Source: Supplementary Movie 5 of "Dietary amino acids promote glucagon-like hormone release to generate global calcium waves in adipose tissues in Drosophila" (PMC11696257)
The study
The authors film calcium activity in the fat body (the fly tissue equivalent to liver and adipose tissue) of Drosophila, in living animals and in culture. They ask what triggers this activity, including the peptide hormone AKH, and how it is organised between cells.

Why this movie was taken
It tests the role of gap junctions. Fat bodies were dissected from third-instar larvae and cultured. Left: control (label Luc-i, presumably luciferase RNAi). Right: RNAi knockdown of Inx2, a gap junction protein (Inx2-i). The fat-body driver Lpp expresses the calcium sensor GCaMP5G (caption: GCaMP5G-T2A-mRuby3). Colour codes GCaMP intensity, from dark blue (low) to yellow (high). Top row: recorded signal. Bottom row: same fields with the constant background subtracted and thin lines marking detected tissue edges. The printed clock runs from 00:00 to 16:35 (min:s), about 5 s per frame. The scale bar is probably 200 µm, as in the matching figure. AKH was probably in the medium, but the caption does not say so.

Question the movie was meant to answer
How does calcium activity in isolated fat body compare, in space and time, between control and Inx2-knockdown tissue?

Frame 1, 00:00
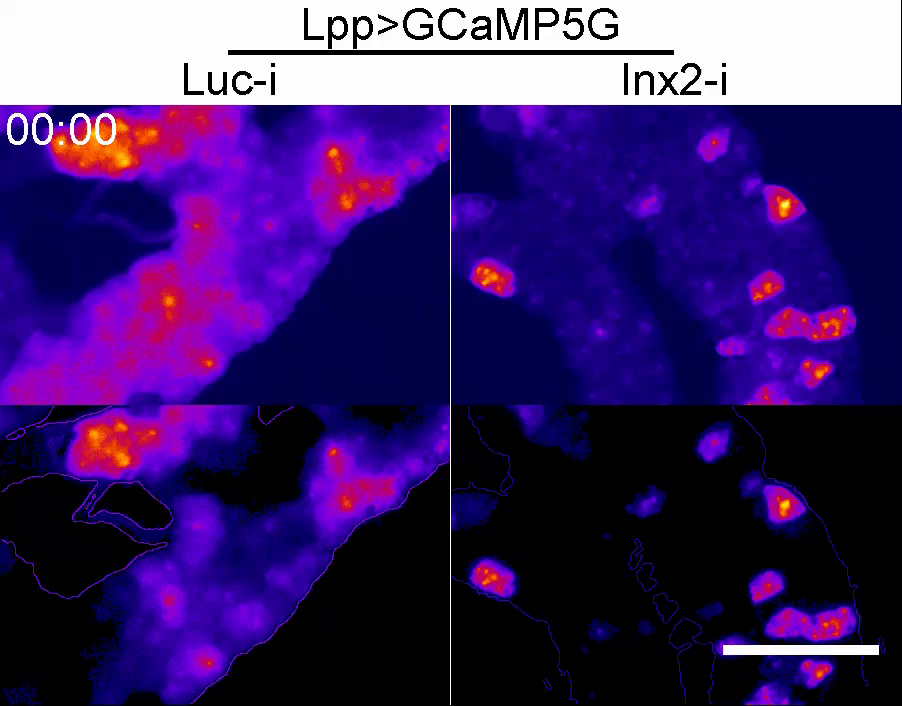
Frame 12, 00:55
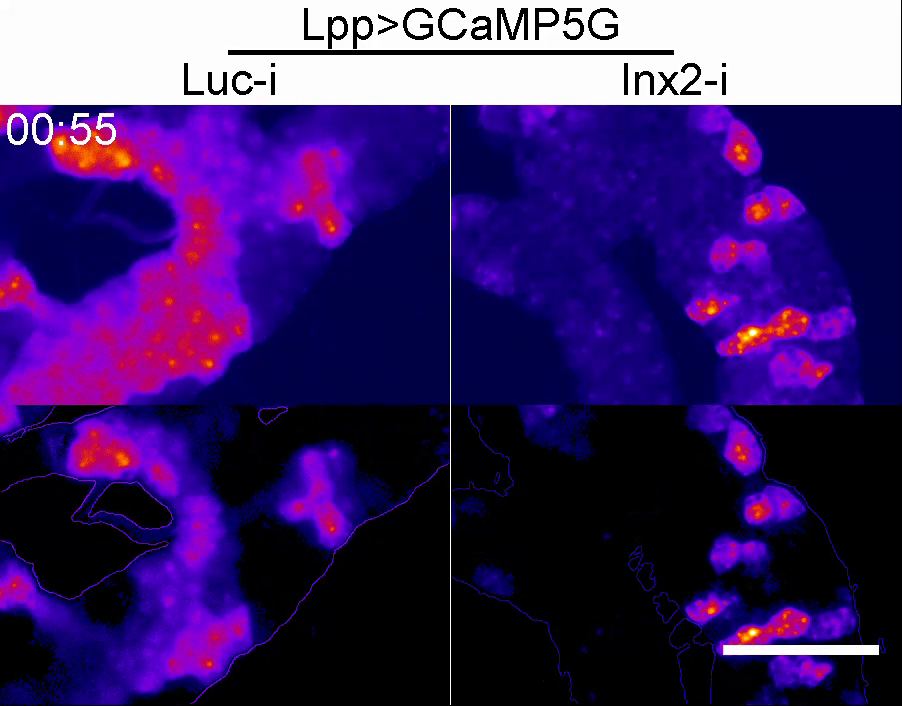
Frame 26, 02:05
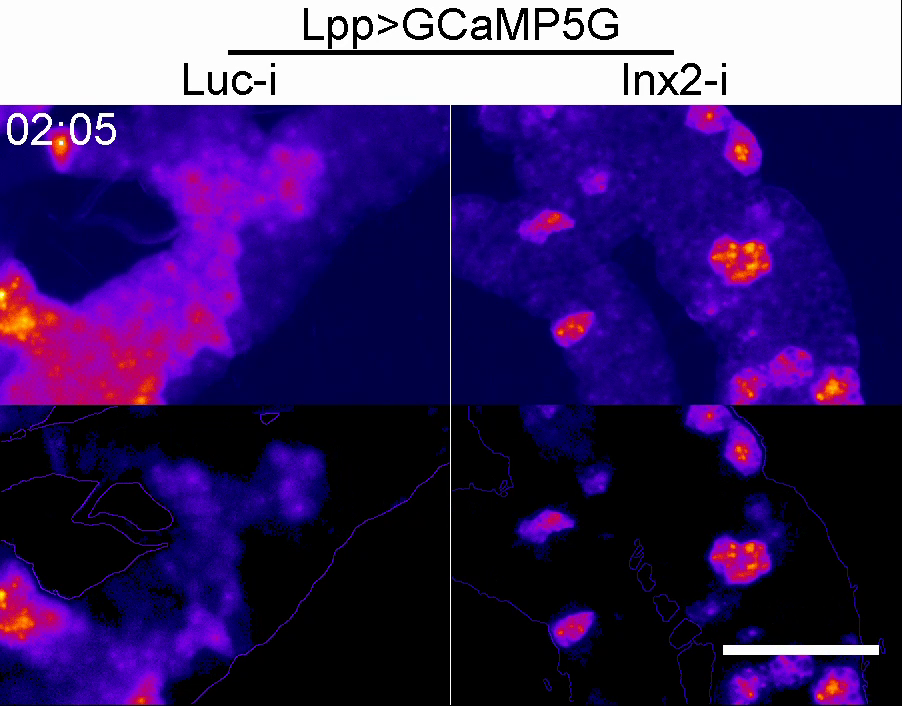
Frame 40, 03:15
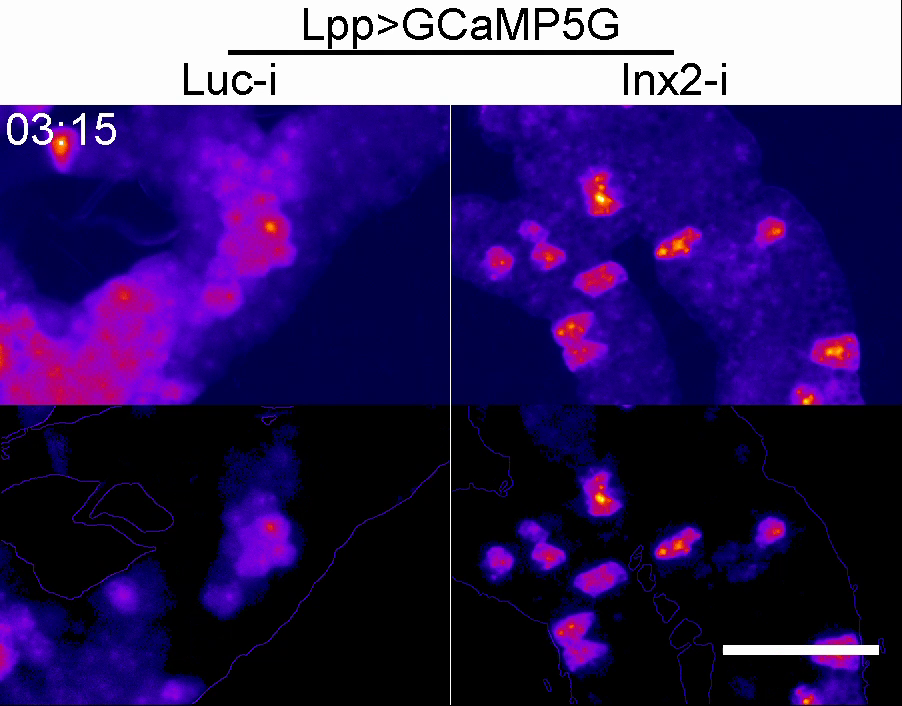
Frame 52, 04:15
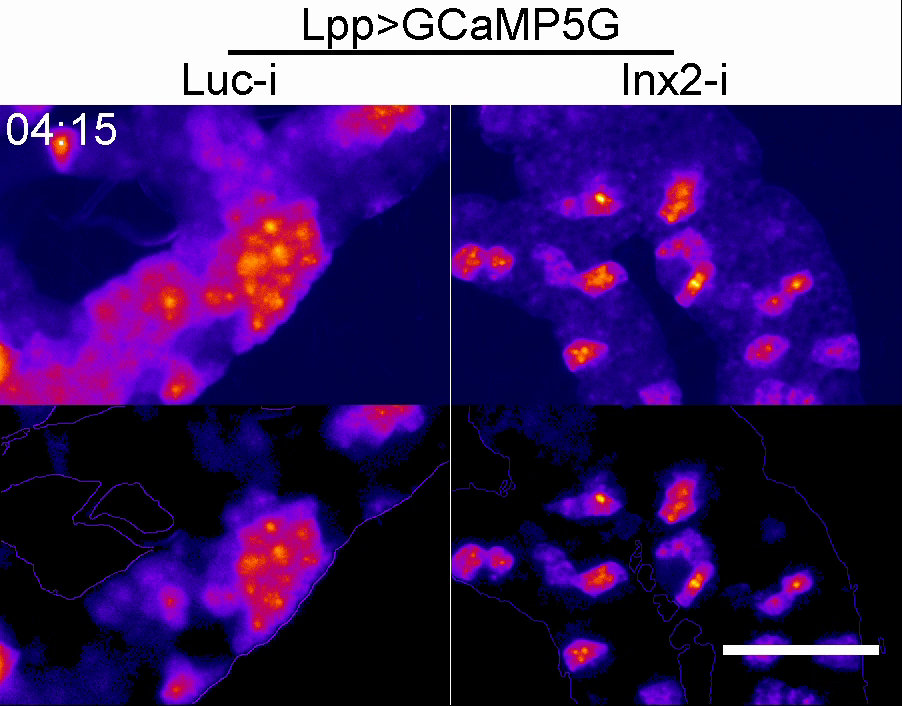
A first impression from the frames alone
Knockdown firing looks random cell by cell, but overall activity shifts slowly from lobe to lobe. Seen: active knockdown cells are mainly in the right lobe at 00:00 to 01:25. They are mainly in the left lobe and near the cleft head around 03:15, and in the joining block around 06:45. They crowd the right lobe again at about 08:25 to 09:25, then favour the left lobe and cleft head around 11:50 to 12:15. The notes describe local exchange and replay but not this regional rhythm. Inference: losing Inx2 may scramble timing between neighbours while leaving a coarse phase gradient across the tissue. A secreted signal, weak residual coupling, or different hormone arrival times at the start followed by uncoupled cycling could each do this.

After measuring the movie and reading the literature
Lobe-to-lobe shift fits scattered, repeating cells
When gap junctions are knocked down in cultured fly fat, activity does favour one lobe and then the other, but in the one tissue filmed this is no larger than scattered patches of cells, most repeating after 6 to 9 minutes (40 of 60), would give by chance.

What cannot be tested comes first: there is one larval knockdown tissue, about two cycles, and no hormone wash-in from different sides. The conclusions cover this tissue only.

The first reader saw firing in Inx2-knockdown fat move slowly from right lobe to left and back, and suggested a coarse phase gradient that outlives gap-junction loss.

The description is largely right. At 00:55 none of the left lobe was active against 23% of the right; at 03:15, 19% against 11%; at 09:25 the right led again, 25% to 7%; at 12:15 the left, 23% to 9%. Between about 4 and 8 min, however, both lobes rose together.

The replay has an ordinary source. Of 60 patches about the size of a cell, 40 have an interval of 6-9 min, and the whole pattern resembles itself after 7.9 min. Thirteen of 15 right-lobe patches active at the start fired again at 8:25-9:25, where 7 were expected; on the left it was 3 of 6, too few to judge. A chance imbalance would thus tend to return once.

The reader's own refutation test was met. Shuffling the traces over the tissue gives lobe differences as large as those seen (p=0.85 with 60 patches, 0.59 with 97; 0.32-0.97 across thresholds), and recurrence is not exceptional.

Some measurements went the other way. With 97 patches, lobe phases differ at p=0.03-0.05 and a gradient reaches p=0.002. Small patches can split one cell and count it twice. With short-range correlation preserved, these become p=0.23-0.34 and 0.30-0.61; among patches at least 60 µm apart the effect is also absent, while control tissue still passes in 80-92% of subsamples. A weak gradient is not excluded. A single whole-field peak near 7 min also exceeds random timing and stays unexplained.

My reading, about 80% likely, is scattered oscillators with similar periods plus neighbour-range correlation. That the neighbour part reflects leftover coupling is inference: about 12% of Inx2 message remains and small spreading events are visible. Adult knockdown tissue shows no regional imbalance, but no replay either.

The source paper plots the ingredients: independent AKH responses (Supp. Fig. 6D) and period distributions (Supp. Fig. 7C). This movie is slower than that plot: 22 of 62 intervals lie within 250-430 s. No figure I opened compares lobes. What is left as new is only a negative result.

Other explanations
1. Weak coarse phase gradient, for example from hormone arrival. For: plain plane-wave p 0.002-0.094; first peaks earlier on the right (median 2.0 vs 5.7 min). Against: p 0.30-0.61 with short-range correlation preserved; fitted wavelength unstable, about 370 or 740 um by patch size. The needed test, AKH washed in from different sides in several tissues, cannot be run; the time of AKH addition in this movie is not given. About 10%.
2. Residual coupling carrying order across a lobe. For: spreading multi-cell blocks, frames 74-86; 0-60 um excess; Inx2 message about 12% of control, read from the graph. Against: no excess trace correlation at 60-300 um. Plausible for small clusters; about 6% for the lobe shift.
3. Secreted paracrine signal. Against: as in 2; added ATP gave no waves in the paper. Other signals untested. About 2%.
4. Display, focus or drift artefact. Against: no duplicated frames, good look-up fit, patch-shaped events. Drift was not measured separately. About 2%.

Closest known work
Nearest: PMC11696257 (source; opened). Same tissue and knockdown; reports independent AKH responses, longer periods and low neighbour correlation. Left as new here: only the negative test of lobe-scale order in one movie. PMC5226819 (opened, selected passages): model cells without gap-junction coupling evolve independently; cites asynchronous oscillations in low-Cx26 GT1-7 cells; same principle, other cells. PMC5317010 (opened by word search only, no match for Inx2): wing-disc oscillations. Search abstracts only: PMC4980486, PMC6180170, PMC11213180 (preprint). No search result described a lobe rhythm in uncoupled fat body.

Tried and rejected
Thresholds 20-60, patch sizes 40, 64, 90 bins, periods 6.8-8.2 min. Random time-shift null (97 patches): L-R SD p=0.51, L-R recurrence p=0.078, left p=0.093, right p=0.062, joining block p=0.001; 60 patches 0.85, 0.17, 0.35, 0.28, 0.12. Joining block against place shuffle p=0.053 and 0.24; one multi-cell event dominates. Within-lobe gradients p=0.11 right, 0.70 left. Pixel onset times in successive cycles correlate at only 0.33 (control 0.57), in windows that cut some cycles. Patches come from clustering traces: large ones can merge synchronous neighbours, small ones can split a cell and inflate short-range correlation. The thinned test has about 20 patches and less power than the full one.

